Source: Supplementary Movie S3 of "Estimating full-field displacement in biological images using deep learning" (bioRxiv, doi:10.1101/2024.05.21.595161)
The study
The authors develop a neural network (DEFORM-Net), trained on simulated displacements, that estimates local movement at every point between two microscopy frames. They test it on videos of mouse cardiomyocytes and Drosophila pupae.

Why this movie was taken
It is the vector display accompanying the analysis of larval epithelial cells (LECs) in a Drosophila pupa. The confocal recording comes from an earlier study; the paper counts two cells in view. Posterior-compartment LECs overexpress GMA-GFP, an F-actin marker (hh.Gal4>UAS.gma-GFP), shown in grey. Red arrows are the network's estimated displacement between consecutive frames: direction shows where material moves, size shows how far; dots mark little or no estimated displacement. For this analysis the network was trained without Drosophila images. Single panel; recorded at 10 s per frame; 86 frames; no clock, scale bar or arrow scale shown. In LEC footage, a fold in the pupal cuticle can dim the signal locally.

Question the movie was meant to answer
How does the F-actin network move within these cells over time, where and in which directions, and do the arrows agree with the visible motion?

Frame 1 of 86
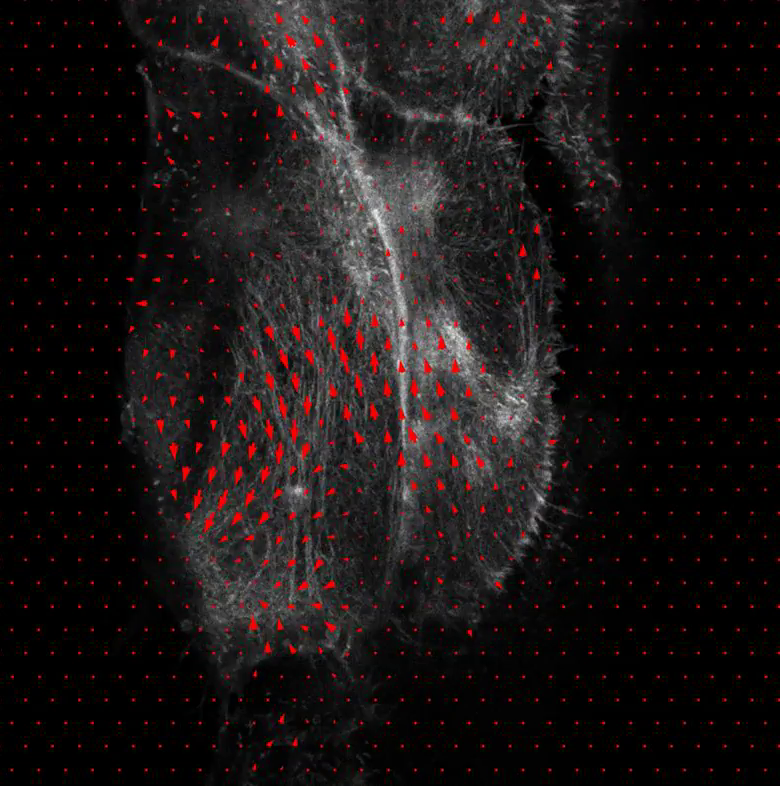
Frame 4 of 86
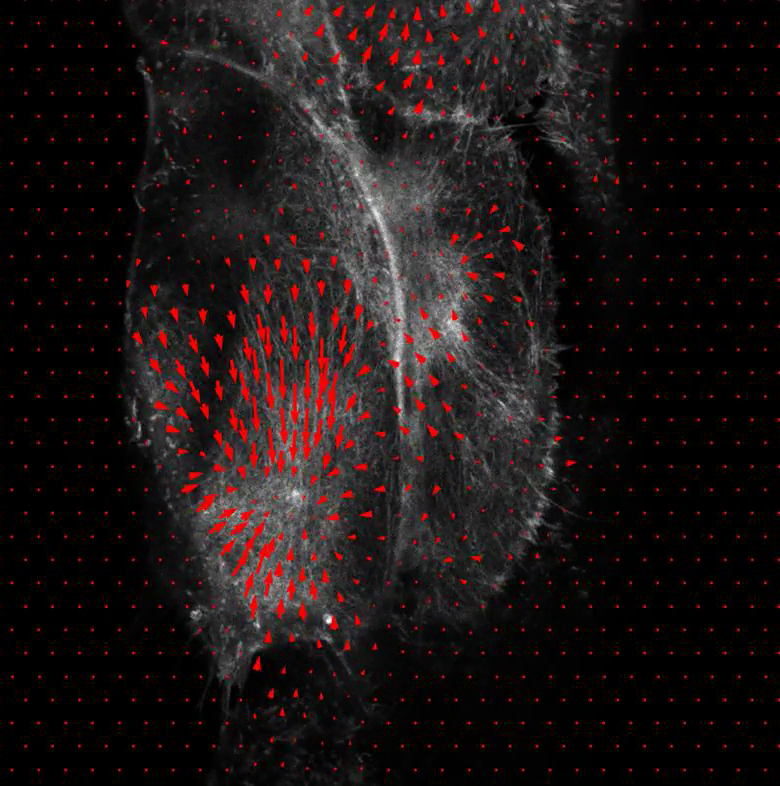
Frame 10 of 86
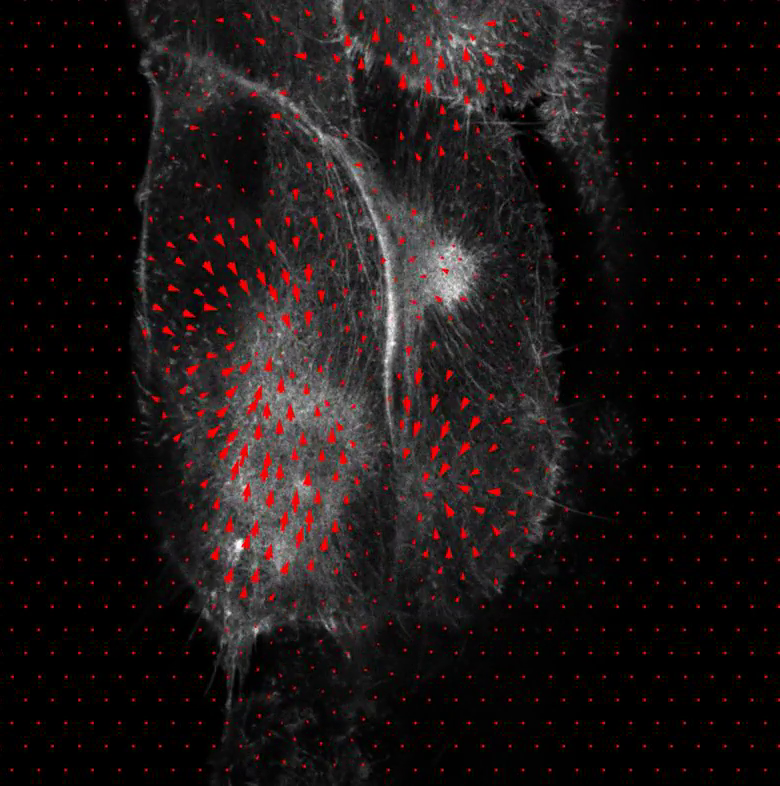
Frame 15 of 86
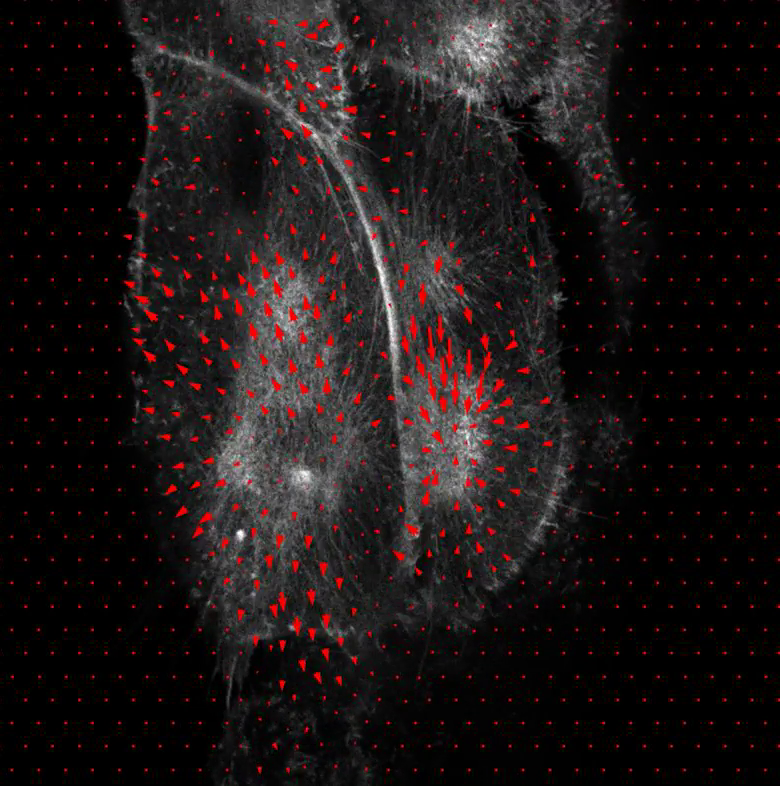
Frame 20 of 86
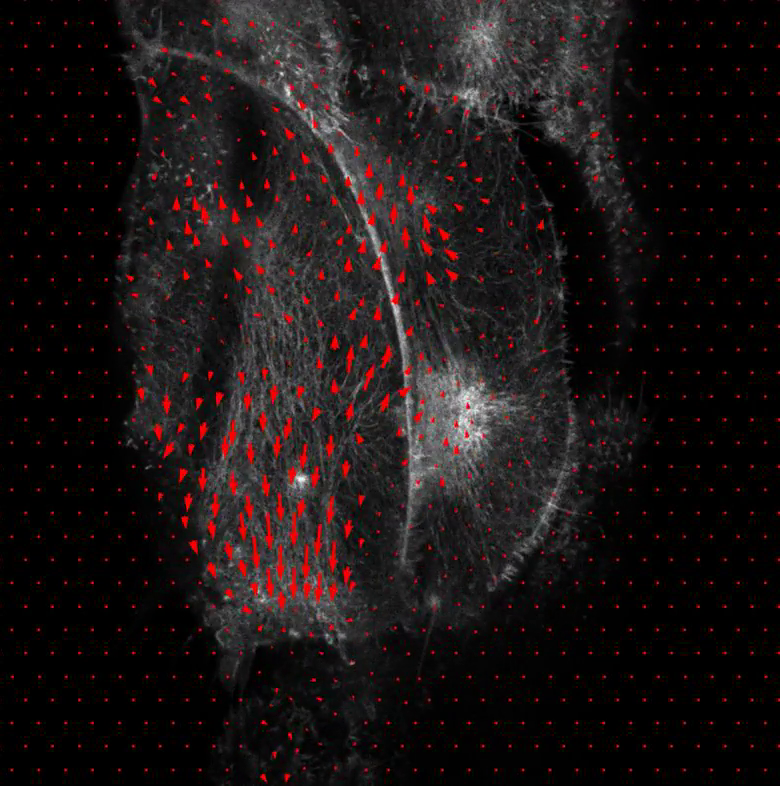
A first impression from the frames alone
Contraction waves run one way along the cell and advance into oncoming actin. Seen: four completed contractions begin or first gather at the far end (sinks near frames 4, 24, 45 and 64) and reach the upper half 11-20 frames later. None starts at the upper end and runs back. At the front, arrows point back toward the mesh while the mesh still extends forward (frames 8-10, 28-32, 47-55, 66-71). Earlier notes put the front at two to three times the speed of the actin. Inference: this is a propagating assembly-contraction wave with a fixed pacemaker end, not transported material. A Rho-actomyosin excitable wave would fit. One-way travel implies a standing polarity or a refractory wake.

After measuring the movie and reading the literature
Actin contraction sweeps one way through a cell
In one fly larval skin cell, four dense actin bands in 14 minutes sweep the same way along the cell, faster than the actin itself moves, a one-way wave that the source paper already plots; inflow of actin accounts for only part of the brightening.

Rho, myosin, drug and z-stack tests cannot be run on this movie, so mechanism stays open. What follows concerns one cell.

Larval epithelial cells of the fly abdomen carry a large apical actin mesh that contracts about every three minutes. The first reader saw contractions run one way along the left cell and advance into oncoming actin. Both are there. Using the arrow-free grey image and the flow decoded from Movie S2, kymographs show 4 of 4 completed bands, plus an unfinished fifth, travelling from the far end to the upper half. Three of the four start in view; the first is already broad. Waves 2-4 take 11-18 frames to cover 37 um. Direction indices are 0.93-0.98; the intensity index lies outside its time-shift null. The front moves 2.1-3.2 um per frame, while the mesh behind averages 0.2-0.4. Patch tracking agrees: 79 of 83 patches ahead move back and 67 of 77 behind move forward. Against a strict single start site, an independent focus forms in the upper-left lobe at frames 63-72.

The reader asked for a flux test. Before the convergence peak, signal rises 27-40 grey levels and inflow supplies only about 3, in 3 of 3 waves; afterwards signal falls faster than outflow explains. Yet over the whole rise inflow supplies about 60%, and at the ridge it can account for all of it. Brightening leads convergence by at most about a frame, and one-frame misalignment weakens the early signal in wave 2. Local assembly plus advection is the best reading, inferred from display intensities that need not conserve mass. Whether a Rho trigger wave, a mechanical front or a gradient-guided phase wave as in starfish oocytes drives it is untested.

The behaviour did not repeat: the neighbour has alternating foci and the separate myosin-labelled cell central pulses, 0 of 2.

The source paper already plots the core. Fig. 6b is a kymograph of this cell with one-way bands and opposite motion ahead of each, called wave-like motion along the long axis. Figs. 2b, 3d, 4 and 5 show these cells without wave analysis. The original study, PMC7132776, already gives the 180 s period, peripheral start, recruitment plus advection, and Rho1/Rok dependence. What remains new is a direction statistic, a speed ratio and a flux balance in one cell: a modest extension of a plotted result.

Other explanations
1. Bulk transport of a mesh (about 5%): front several times faster than the mesh and actin ahead moves oppositely.
2. Inflow alone (about 10%): it supplies about 60% of the whole rise, and a velocity underestimate or non-linear display could close part of the gap; but brightening starts where computed inflow is near zero or negative.
3. Focus or cortical tilt (about 5%): converging texture seen by patch tracking argues against it; no z data.
Within the wave class, not separable here: 4. phase wave along a standing gradient, as in starfish oocytes (about 30%); 5. mechanical active-gel travelling front, where oncoming flow stretches the cortex ahead (about 35%); 6. Rho-type trigger wave (about 35%).
7. An ordinary peripheral-to-centre LEC pulse in an elongated cell, compatible with the main reading: the original study finds peripheral start in 91% of 65 contractions.

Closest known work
Nearest: PMC7132776 (opened, passages; the original study cited for this recording). Same: 180 s pulses, GMA 'flows' through the cell and 'foci', peripheral start, and focus formation by both new recruitment and advection; dependence on Rho1/Rok/Mbs levels. Not found in the passages read: one-way wave, front speed, flux balance. Its Fig. S2A on flow patterns could not be viewed and may show this.
PMC5783953 (opened, passages): active elastomer theory and germband data with travelling actomyosin-dense fronts. Differs in cell type; flows go to a junction.
PMC5636809 (opened, passages): one-way starfish oocyte contraction wave guided by a cdk1 gradient through RhoA/Rok/myosin. Differs in cell type and scale.
Abstracts only, not opened: PMC9000090, PMC8982894, PMC10659369, PMC4905281 (travelling or excitable cortical waves elsewhere).
Left as new: numbers for one cell (direction index, front-to-mesh speed ratio, flux balance).

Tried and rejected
First arrow decoding had head and tail swapped; corrected on enlarged arrows. My earlier claim that the front brightens mostly by local signal: withdrawn, since inflow supplies about 60% of the whole rise. Bulk transport: rejected by speed ratio and counterflow. Generality to LECs: against it, 0 of 2 other cells. No contraction starting in the upper half: against it, upper-left focus at frames 63-72. Actin leading contraction in time: only 0-1 frame, unresolved. Linear-ridge flux test repeated with local alignment and one-frame shifts: sign kept overall, early signal weak in wave 2 at +1. At the ridge itself inflow equals 64-123% of the rise across scale and background choices, so no net source is shown there. Duplicate frames and saturation excluded.

